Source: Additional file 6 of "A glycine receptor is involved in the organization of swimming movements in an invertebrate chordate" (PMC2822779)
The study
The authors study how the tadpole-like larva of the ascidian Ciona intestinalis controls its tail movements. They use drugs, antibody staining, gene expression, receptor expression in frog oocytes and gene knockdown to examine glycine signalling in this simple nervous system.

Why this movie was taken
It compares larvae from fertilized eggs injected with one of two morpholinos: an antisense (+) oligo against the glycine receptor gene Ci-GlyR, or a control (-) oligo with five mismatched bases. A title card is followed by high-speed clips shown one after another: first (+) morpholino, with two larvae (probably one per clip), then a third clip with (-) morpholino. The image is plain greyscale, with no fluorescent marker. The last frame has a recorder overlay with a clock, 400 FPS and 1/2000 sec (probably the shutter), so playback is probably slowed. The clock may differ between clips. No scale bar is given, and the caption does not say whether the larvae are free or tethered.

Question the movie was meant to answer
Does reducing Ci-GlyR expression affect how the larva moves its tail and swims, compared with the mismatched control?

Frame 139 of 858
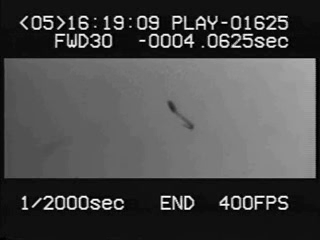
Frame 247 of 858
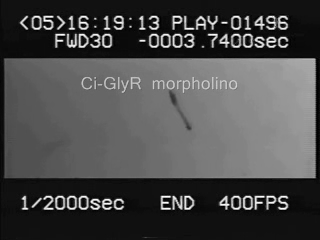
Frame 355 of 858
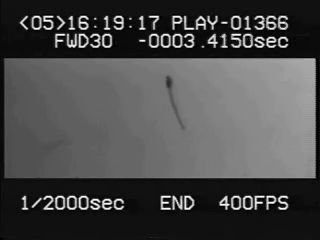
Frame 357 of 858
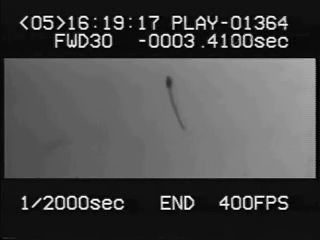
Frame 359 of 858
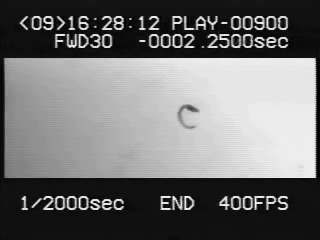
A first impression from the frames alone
With GlyR reduced, the opposite side seems to lose its stroke rather than contract together with its partner. Seen: about nine flexions all close toward one side, and the tail base returns to the midline without a clear bend beyond it. The tail straightens between most flexions and is not held stiff. Established: crossed inhibition keeps the two sides out of phase, so simply removing it should free both sides and favour co-contraction. Inference: a quiet opposite side suggests that glycine does more than silence it. The opposite motor pool may need inhibition in order to fire next, by post-inhibitory rebound, so weak GlyR would remove both the brake and the trigger. Alternatives are co-contraction with one side stronger, uneven knockdown, or a normal one-sided flicking behaviour.

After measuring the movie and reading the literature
Weak-glycine larvae flick one side, partly counter-bend
As the authors reported, sea-squirt larvae with a glycine receptor knocked down flick mainly to one side; of the two larvae filmed, one never bends its tail base the other way but hooks its tail tip that way in some cycles, and the other counter-bends in five successive cycles, so the opposite side does not look silent for want of a trigger.

The first reader saw a Ci-GlyR morphant whose tail base always flexes to one side, and proposed that the opposite motor pool is silent because it has lost the inhibition that makes it rebound. What that needs, recordings from both sides, does not exist for these larvae, and only two morphants were filmed.

The basal asymmetry in larva 1 is real. Nine maxima, all of one sign, reach 45-104 degrees, and none of 109 samples falls below -10 degrees in any of four measuring windows. The mismatch larva has 32 of 73 samples below -10 and 21 above +10. The free larva in the other movie also beats to both sides.

That nothing bends the other way is not right, but the evidence in larva 1 is weak. Tip bends of 17-32 degrees to the other side appear in four of eight troughs, with visible hooks. Against an active cause, 13 of the 21 samples occur while the base is already entering the next flexion, when drag could bend the tip. Hooks without that excuse remain in three of eight troughs. The larva is also seen obliquely, so some bending is hidden.

The second morphant carries the argument. Its base crosses the midline in five of six troughs, by 7-17 degrees. In four of six its mid-tail is already bent 35-50 degrees the other way at or near the base minimum, before the fast return (seen). A pool unable to fire without glycine should not do this. In the tadpole work where rebound is needed, both sides stop when it fails; here one side continues. Lost rebound is disfavoured, not excluded, because knockdown may be incomplete.

The paper already reports the main result: ten of ten morphants flicked unilaterally, eleven of eleven controls alternated, and frequency was unchanged. Figure 6A shows one channel beating while the other goes quiet after an early burst. The authors conclude that glycine coordinates two sides which each keep rhythm. The movie fits that, with one side dominating. One-sided flicking is also in the Ciona repertoire without this knockdown.

What is left is small: in these two larvae the opposite stroke is weakest at the tail base, where the receptor's reporter is strongest in muscle. A weak opposite motor pool would look the same.

Verdict: basal asymmetry confirmed in the larva described; a silent opposite side not confirmed; rebound reading not supported; main result already published.

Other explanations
1. LOST POST-INHIBITORY REBOUND (first reader). About 10%. For: larva 1 shows no basal counter-bend in 8 of 8 troughs; in Xenopus tadpoles fast one-sided silencing ends swimming because dIN rebound fails (PMC3542422). Against: larva 2 counter-bends in 5 of 6 troughs; Fig 6A R moves; in that tadpole work BOTH sides stop, whereas here the dominant side, which would also lose its trigger, keeps beating. Residual receptor could rescue some rebound. No electrical test.

2. CO-CONTRACTION WITH ONE SIDE STRONGER. About 12%. For: zebrafish bandoneon glycine-receptor mutants contract both sides and shorten (PMC4925712). Against: shortening here comes with an end-on hooked tip and so is explained by foreshortening; length does not track base bend (r = -0.20); authors saw no 'writhing'. Movement alone cannot exclude weak co-activation.

3. NORMAL ONE-SIDED FLICKING, unrelated to the oligo. About 8%. For: Ciona larvae show persistent unidirectional flicking and asymmetric beats without this knockdown (PMC9352054). Against: 10/10 (+)MO versus 11/11 (-)MO alternating.

4. OBLIQUE VIEW OR ROLL hiding basal bends in larva 1, as a full explanation. About 5%; as a contributor it is shown by the length changes. Against: the base never crosses in any window.

5. Uneven knockdown or another cause of the dominant side: about 5%, not testable here.

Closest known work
Nearest: PMC2822779 (source, opened). Same larvae, same one-sided flicks. Left as new: only the description that opposite bends remain (larva 2, 5 of 6 troughs; larva 1, tip only), which weakens a silent-side reading.
PMC9352054 (opened, passages): persistent unidirectional flicking and asymmetric beats in Ciona; similar behaviour, no glycine receptor knockdown.
PMC3542422 (opened, passages): rebound needs crossed inhibition in Xenopus tadpoles; the proposed mechanism, but both sides stop.
PMC4925712 (opened, passages): zebrafish glycine-receptor mutants co-contract; same receptor family, different movement.
PMC9880257 (opened, passages): stimulating one MN2 gives ipsilateral contraction; unilateral flicks precede swimming; no glycine receptor test in the passages read.
PMC5140270 (opened, passages): Ciona connectome, background.
PMC6303192, PMC7438329 (not opened, search results only): Ih in tadpole interneurons; strychnine-type bilateral contraction in zebrafish.

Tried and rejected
A check (first segmentation) returned nothing; a check followed the caption letters and failed in dim clip 3; neither is used. A check masked the caption, overlays were inspected, and one bad frame (251) was dropped. Clip 3 is dim: 73 of 127 samples used, caption frames excluded, and only base angles relied on. Claim dropped after a check: that larva 1's hooks in general show an active opposite stroke; only 3 of 8 troughs have hooks that drag lag from the next flexion does not explain. Shortening as evidence for co-contraction was rejected (foreshortening). S1 was viewed, not traced. Anatomical left and right cannot be assigned.

